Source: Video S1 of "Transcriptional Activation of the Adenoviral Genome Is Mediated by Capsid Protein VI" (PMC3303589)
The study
The authors ask how adenovirus capsid protein VI relates to the cellular transcriptional repressor Daxx and to PML nuclear bodies (dot-like nuclear structures) early in infection, using infection, transfection and microinjection of human cells.

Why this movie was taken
To follow Daxx and PML live after adding purified protein VI without virus. U2OS cells express Daxx-mCherry and PML-GFP. The left of two neighbouring cells was injected in the cytoplasm with recombinant wild-type protein VI (label VI-wt, 0.3 µg/µl); the right cell is the uninjected neighbour. Left panel: Daxx-mCherry (grey); middle: PML-GFP (grey); right: overlay, Daxx red, PML green, overlap yellow. Blue in the grey panels is probably a display colour for pixels with no signal (not explained). Single confocal section, 37°C, 20 s intervals: 10 frames before and 40 after injection. Printed clock (min:s) runs from -03:20 to 13:00; about 1-2 min passed between injection and imaging, and whether the clock includes this is unclear. No scale bar.

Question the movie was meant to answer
Does the distribution of Daxx or PML differ before and after injection, compared with the neighbouring cell, and if so where and when?

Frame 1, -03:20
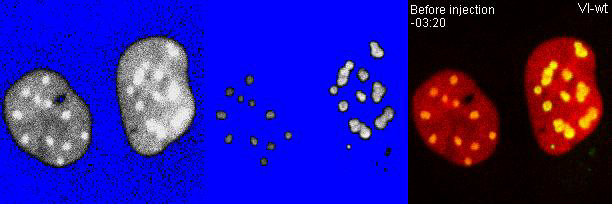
Two U2OS nuclei are at rest before injection, each dividing Daxx between two pools: a diffuse one throughout the nucleoplasm and a concentrated one in PML bodies. PML builds these bodies. From other work, SUMO-modified PML holds Daxx there through Daxx's SUMO-interacting motif [PMC12295420], and Daxx molecules exchange continually with the nucleoplasm. Daxx, working with ATRX, represses chromatin and incoming viral genomes, which makes it an obstacle for adenovirus. Protein VI is a capsid component released during entry; putting it alone into the cytoplasm tests whether it can shift Daxx or PML without viral genes. It carries no label here, so only the host's response will be visible.

In the cell to be injected, Daxx-mCherry fills the nucleus except for one sharp small gap, possibly a nucleolus, and a few shallower Daxx-poor areas, and it peaks at eleven small, separate foci that coincide with PML-GFP. The neighbour's bodies are larger, brighter and partly clustered, probably because it expresses more PML-GFP, so each cell is best compared with its own baseline. One tiny PML dot near the neighbour's nuclear edge shows little Daxx enrichment. Neither cell has appreciable cytoplasmic Daxx, so any export should stand out, whereas release from bodies alone would show as dimmer Daxx foci with PML still in place.

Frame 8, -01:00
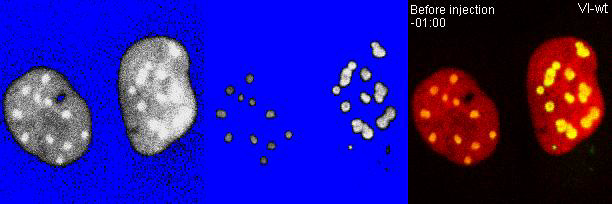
Both cells hold Daxx and PML at steady state through these 2 min 20 s. In the cell to be injected, the same eleven PML bodies keep their places and their Daxx, the nucleoplasmic pool stays even, and no Daxx appears in the cytoplasm. Exchange between bodies and nucleoplasm probably continues, but balanced binding and release leave the totals unchanged and so cannot be seen here.

The neighbour's nucleus creeps slightly, carrying its bodies largely together, and its clustered bodies neither fuse nor split. This fits other work in which most PML bodies make only small, confined movements within the surrounding chromatin.

The baseline also shows that repeated imaging has not visibly bleached either reporter or driven Daxx off PML. A later loss confined to the injected cell would therefore point to the injection, although this neighbour cannot separate protein VI from the mechanical effect of the needle.

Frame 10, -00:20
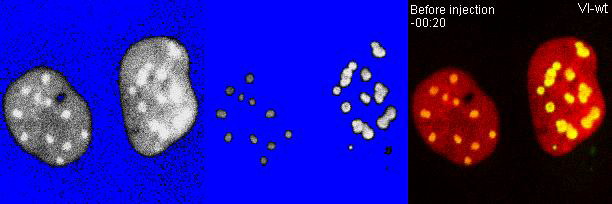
Daxx and PML stay at their steady state up to this last frame before injection. In the cell to be injected, all eleven PML bodies hold their places and keep their Daxx, the nucleoplasmic Daxx pool stays even, and the cytoplasm remains free of visible Daxx. Small frame-to-frame flicker in the foci shows no consistent trend, so retention by PML and release to the nucleoplasm probably still balance.

The neighbour's nucleus shifts very slightly with its bodies, and its clusters stay as they were. Its Daxx signal is close to the display maximum around these clusters, so a modest loss there could go unnoticed; it is a better control for gross redistribution than for subtle change. A faint PML-GFP patch just outside this nucleus, already present earlier, could be a little cytoplasmic PML or autofluorescence. Since it precedes injection, it should not later be read as PML export.

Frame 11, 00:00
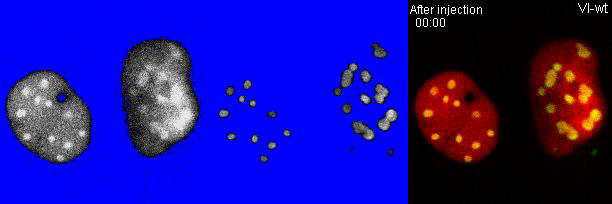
Daxx is still held in PML bodies in the injected cell at this first view after protein VI entered its cytoplasm. All eleven bodies remain in nearly the same arrangement, most keep both proteins, the nucleoplasm keeps its level, and no Daxx is visible in the cytoplasm. The foci stand out from the nucleoplasm by about a sixth less than before, and PML falls somewhat with them; one body dims in Daxx and PML together, which fits drifting out of the optical section better than selective Daxx release. The nuclear outline is slightly smaller, from refocusing or perhaps mild deformation by the needle.

The larger change is in the uninjected neighbour: Daxx and PML both fade, mainly on the side facing the injected cell, while the bodies keep their layout. This nucleus probably now lies differently in the confocal section. The faint Daxx-channel background also drops across the whole field, so imaging conditions changed over the gap and the neighbour's drop is not evidence of a protein VI effect.

Because 1–2 min passed unseen, a brief early response cannot be excluded. If protein VI acts on Daxx, it has probably not yet done so on a large scale. This frame is the better baseline for what follows.

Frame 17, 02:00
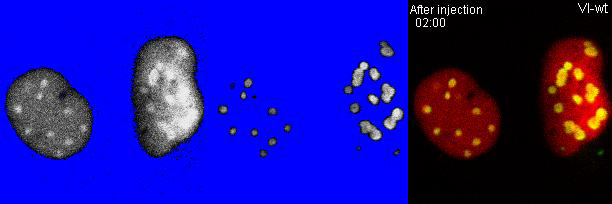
The injected cell loses Daxx-mCherry signal from both nuclear pools. The nucleoplasm falls by about a sixth in these two minutes, mostly within the first 40 s and then more slowly, with most of the bodies still in place and still holding some Daxx. In bodies that keep their PML-GFP, the Daxx held above the nucleoplasm falls by roughly a quarter, a little more than the nucleoplasm itself, as some early release from the bodies would predict. Released Daxx should first raise the nucleoplasmic level, however, and that falls too, while no Daxx appears in the cytoplasm to account for it.

Part of the drop is probably a shift of the optical section through this nucleus. Two bodies nearly vanish in both proteins, another regains PML, the Daxx-poor gap becomes less distinct and the nuclear edge beside it indents. Over the same two minutes the neighbour brightens in both reporters with its bodies unchanged, so the plane may still be settling after injection. Bleaching alone is unlikely for the same reason, and that recovery supports the reading that the neighbour's fading was positional. A protein VI effect on Daxx is possible but not yet separable from focus.

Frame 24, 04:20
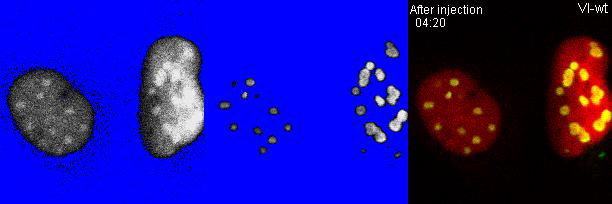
Daxx is beginning to appear in the cytoplasm of the injected cell while its nuclear level keeps falling. By about 03:20 a sparse Daxx-mCherry signal surrounds part of this nucleus; it thickens through 04:20, mostly on the side facing the neighbour and below. The nucleoplasm and the Daxx foci dim together, yet the PML bodies largely keep their places and PML-GFP shows no matching halo. This suggests that Daxx is leaving while the PML scaffold stays, with exchange from the bodies feeding a draining nucleoplasmic pool. Focus drift alone, favoured earlier for part of the loss, now explains less.

Daxx-mCherry, over 100 kDa, should cross nuclear pores slowly unless transported, so protein VI probably promotes its export or blocks its return. Leakage through a needle-damaged envelope remains possible. The cytoplasmic signal is barely above zero, and faint specks fringe the neighbour too, but that nucleus keeps bright Daxx and bodies while shifting slightly away.

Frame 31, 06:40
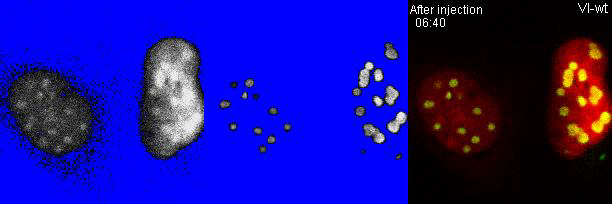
Daxx keeps draining from the injected cell's nucleus into its cytoplasm, with the nucleoplasm losing about a quarter of its Daxx in this interval and no sudden burst. The cytoplasmic Daxx-mCherry thickens, most of all up to about 05:20, and now surrounds the nucleus, reaching far below it. Blur from the nucleus cannot explain this, because the nucleus dims as the halo grows. The signal stays at about a fifth of the nucleoplasmic level, probably because Daxx is diluted into a larger volume.

PML bodies hold their positions and most of their PML-GFP. Their Daxx foci look dimmer mainly because the nucleoplasm around and within them fades: the amount by which they exceed it hardly changes. PML therefore keeps the Daxx it binds while the diffuse pool leaves, so the bodies are not being stripped first. As the diffuse Daxx thins, at least three patches without PML-GFP also begin to stand out, to about 1.6 times the nucleoplasm. These places were not clearly Daxx-rich at the start, so they probably hold a less mobile fraction, on chromatin or at nucleoli.

The uninjected neighbour keeps bright Daxx and its clustered bodies, so the loss is specific to the injected cell. Protein VI probably drives it, but a slow leak through a damaged nuclear envelope would look similar.

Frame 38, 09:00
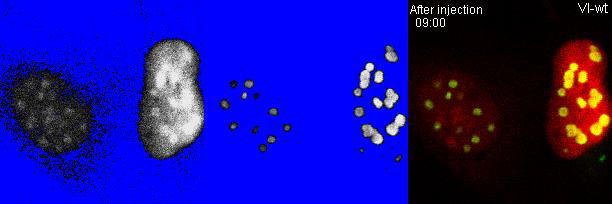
Daxx is still leaving the injected cell's nucleus, with no sign of a plateau. Its nucleoplasmic signal dims by about another fifth. Close to the nucleus the cytoplasmic Daxx-mCherry rises only slightly, while farther out it increases more, so Daxx is spreading through the cytoplasm and the nuclear border is less sharp. The cytoplasmic Daxx stays diffuse, without visible clumps, suggesting a soluble pool.

The PML scaffold largely outlasts this loss. Most bodies keep their positions and PML-GFP, and their Daxx foci, though fainter, stand out more relative to the thinning nucleoplasm, as expected if PML still binds Daxx. The patches without PML-GFP, most clearly one near the nuclear centre and one toward the lower edge, also lose Daxx more slowly than their surroundings and now reach about 1.6 to 1.8 times the nucleoplasm. One lower body fades mainly in PML while keeping some Daxx, the opposite of Daxx stripping; it may be partly leaving the section.

The neighbour brightens slightly in both reporters, arguing against general bleaching. Because nuclear Daxx still exceeds cytoplasmic Daxx, the movement runs down its apparent gradient. Protein VI-promoted export remains probable, but passive leakage through a damaged envelope would also fit. From other work, protein VI itself can lyse membranes through its N-terminal amphipathic helix [PMC2841620], so such damage need not come from the needle.

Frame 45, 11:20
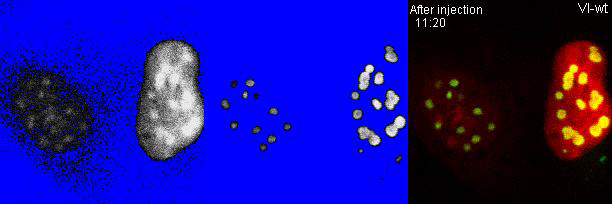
Daxx continues to drain from the injected cell's nucleus, but more slowly: the nucleoplasm loses about a fifth of its remaining signal while the neighbour stays level. The cytoplasmic Daxx-mCherry close to the nucleus no longer rises and stays diffuse, so further Daxx is probably spreading outward through the cytoplasm or leaving this optical section. The two levels move closer, but the nucleoplasm is still well over twice the cytoplasm. Daxx foci are faint but their excess over the nucleoplasm hardly changes, which suggests that PML keeps binding the Daxx it holds. The Daxx patches without a clear PML body, the strongest near the nuclear centre, now reach about twice the nucleoplasm because they lose Daxx more slowly; they may be a fraction held on chromatin or at nucleoli.

The PML scaffold stays in place. The lower body that had lost PML-GFP gradually regains it from about 09:40, so its fading was probably a focus effect, not PML loss.

The neighbour keeps its bright Daxx and clustered bodies, so Daxx loss stays confined to the injected cell. PML-GFP still shows no cytoplasmic halo, but as most visible PML is held in bodies, this cannot rule out a leaky envelope.

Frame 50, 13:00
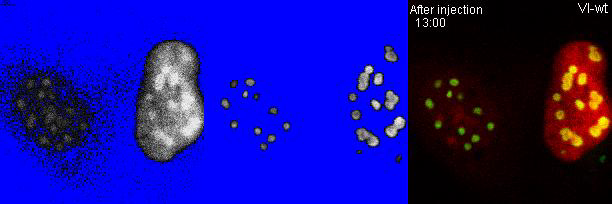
The injected cell's nucleus has lost most of its diffuse Daxx, about 70% since the first view after injection, but it is not empty. Nucleoplasmic Daxx-mCherry remains more than twice the diffuse cytoplasmic level next to it, so the two pools have come closer without reaching balance. Its last small dimming is matched by a similar dimming in the neighbour, so this interval gives no clear evidence of further specific loss.

Against the darker nucleoplasm, faint Daxx foci stand out at most PML bodies, including one at the upper nuclear edge that was hard to see before. Their excess over the nucleoplasm has fallen far less than the nucleoplasm itself, which suggests that PML holds its Daxx more firmly than the nucleoplasm does. The patches without PML persist at about twice the nucleoplasm, consistent with another slowly exchanging Daxx fraction.

All eleven PML bodies remain in place, and the neighbour keeps abundant nuclear Daxx. In this cell, then, the diffuse nuclear Daxx moves to the cytoplasm over minutes while the PML scaffold and part of its Daxx stay. If protein VI is the cause, it could lift Daxx repression before viral genes act. A leaky nuclear envelope, from the needle or from protein VI's own membrane-lysing activity, remains untested here.

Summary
Daxx, a transcriptional repressor, is shared between the nucleoplasm and PML bodies. From other work, it binds SUMO-modified PML and exchanges continually with the nucleoplasm. Both cells held this arrangement steady from -03:20 to -00:20. At 00:00, after an unseen gap of 1–2 min, the injected cell still kept Daxx in its nucleoplasm and bodies. By 02:00 both pools had dimmed, partly perhaps through a focus shift. From about 02:40 to 03:20 diffuse Daxx appeared in its cytoplasm; it rose fastest up to about 05:20 and spread outward through 09:00 as nuclear Daxx fell. By 13:00 the nucleoplasm had lost about 70% of its Daxx since 00:00, yet was still more than twice as bright as the nearby cytoplasm.

The PML scaffold stayed: all eleven bodies were present at 13:00, most with faint Daxx foci. After about 02:20 the Daxx these bodies held above the nucleoplasm fell by only about a fifth, while the nucleoplasm fell by about two thirds. The cytoplasmic Daxx therefore probably came mainly from the diffuse pool, and PML kept part of its Daxx. The uninjected neighbour kept abundant nuclear Daxx and its clustered bodies. Protein VI is the probable trigger, but it was not visible, and how Daxx crosses the nuclear envelope remains unknown.

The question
Yes for Daxx: after injection it falls in the injected cell's nucleoplasm, less so in its PML bodies, and appears in the cytoplasm. Compare 00:00 with 04:20, 09:00 and 13:00; imaging conditions changed between -00:20 and 00:00, so 00:00 is the safer baseline. The nuclear decline is visible by 02:00 and cytoplasmic Daxx from about 02:40 to 03:20. PML's body pattern does not lastingly change; fading of single bodies was probably focus. The neighbour shows no comparable Daxx loss, despite shifts in position and brightness.

The movie answers the descriptive question clearly for this one pair, except for the unseen first minutes. It answers only partly whether protein VI is responsible. The paper's two companion movies help: after injection of the variant VI-M1, whose PPxY motif is altered in the virus of that name [PMC2841620], Daxx leaves the nucleus much as here, while after VI-delta54 the Daxx foci weaken and recover with no comparable cytoplasmic halo. Injection by itself therefore need not release Daxx. A needle-only control is not among these movies, and each shows one pair of cells.

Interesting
1. The Daxx held at PML bodies above the nucleoplasm barely falls after 02:20, while diffuse Daxx drains. If bound Daxx simply followed the free pool, both should fall together; PML may bind it tightly or be near saturation, so protein VI may not work mainly by blocking that binding. VI-M1 gives a similar pattern. Moderately sure; an early partial release before 02:20 is mixed with focus. Test: photobleach Daxx in the bodies before and after injection, and compare a Daxx mutant lacking its SUMO-interacting motif.

2. At least three Daxx patches without PML emerge from about 05:20 and stand at about twice the nucleoplasm by 13:00, because they lose Daxx more slowly. Two lie where Daxx was no higher than in the nucleoplasm before injection. They could be nucleolar or chromatin-bound Daxx, perhaps with ATRX. A similar patch appears after VI-M1. Moderately sure that they are real, low confidence in what they are. Test: take z-stacks, stain for nucleoli, ATRX and heterochromatin, and repeat in ATRX-depleted cells.

3. Protein VI lyses membranes through its N-terminal amphipathic helix [PMC2841620], which VI-delta54, by its name, probably lacks. Daxx could thus leave through a nuclear envelope that protein VI itself makes leaky, instead of by specific export. Low confidence: no marker here reports envelope integrity. Test: co-inject a large inert dextran, watch an unrelated nuclear protein, and measure whole-cell Daxx in z-stacks with and without export or proteasome inhibitors.

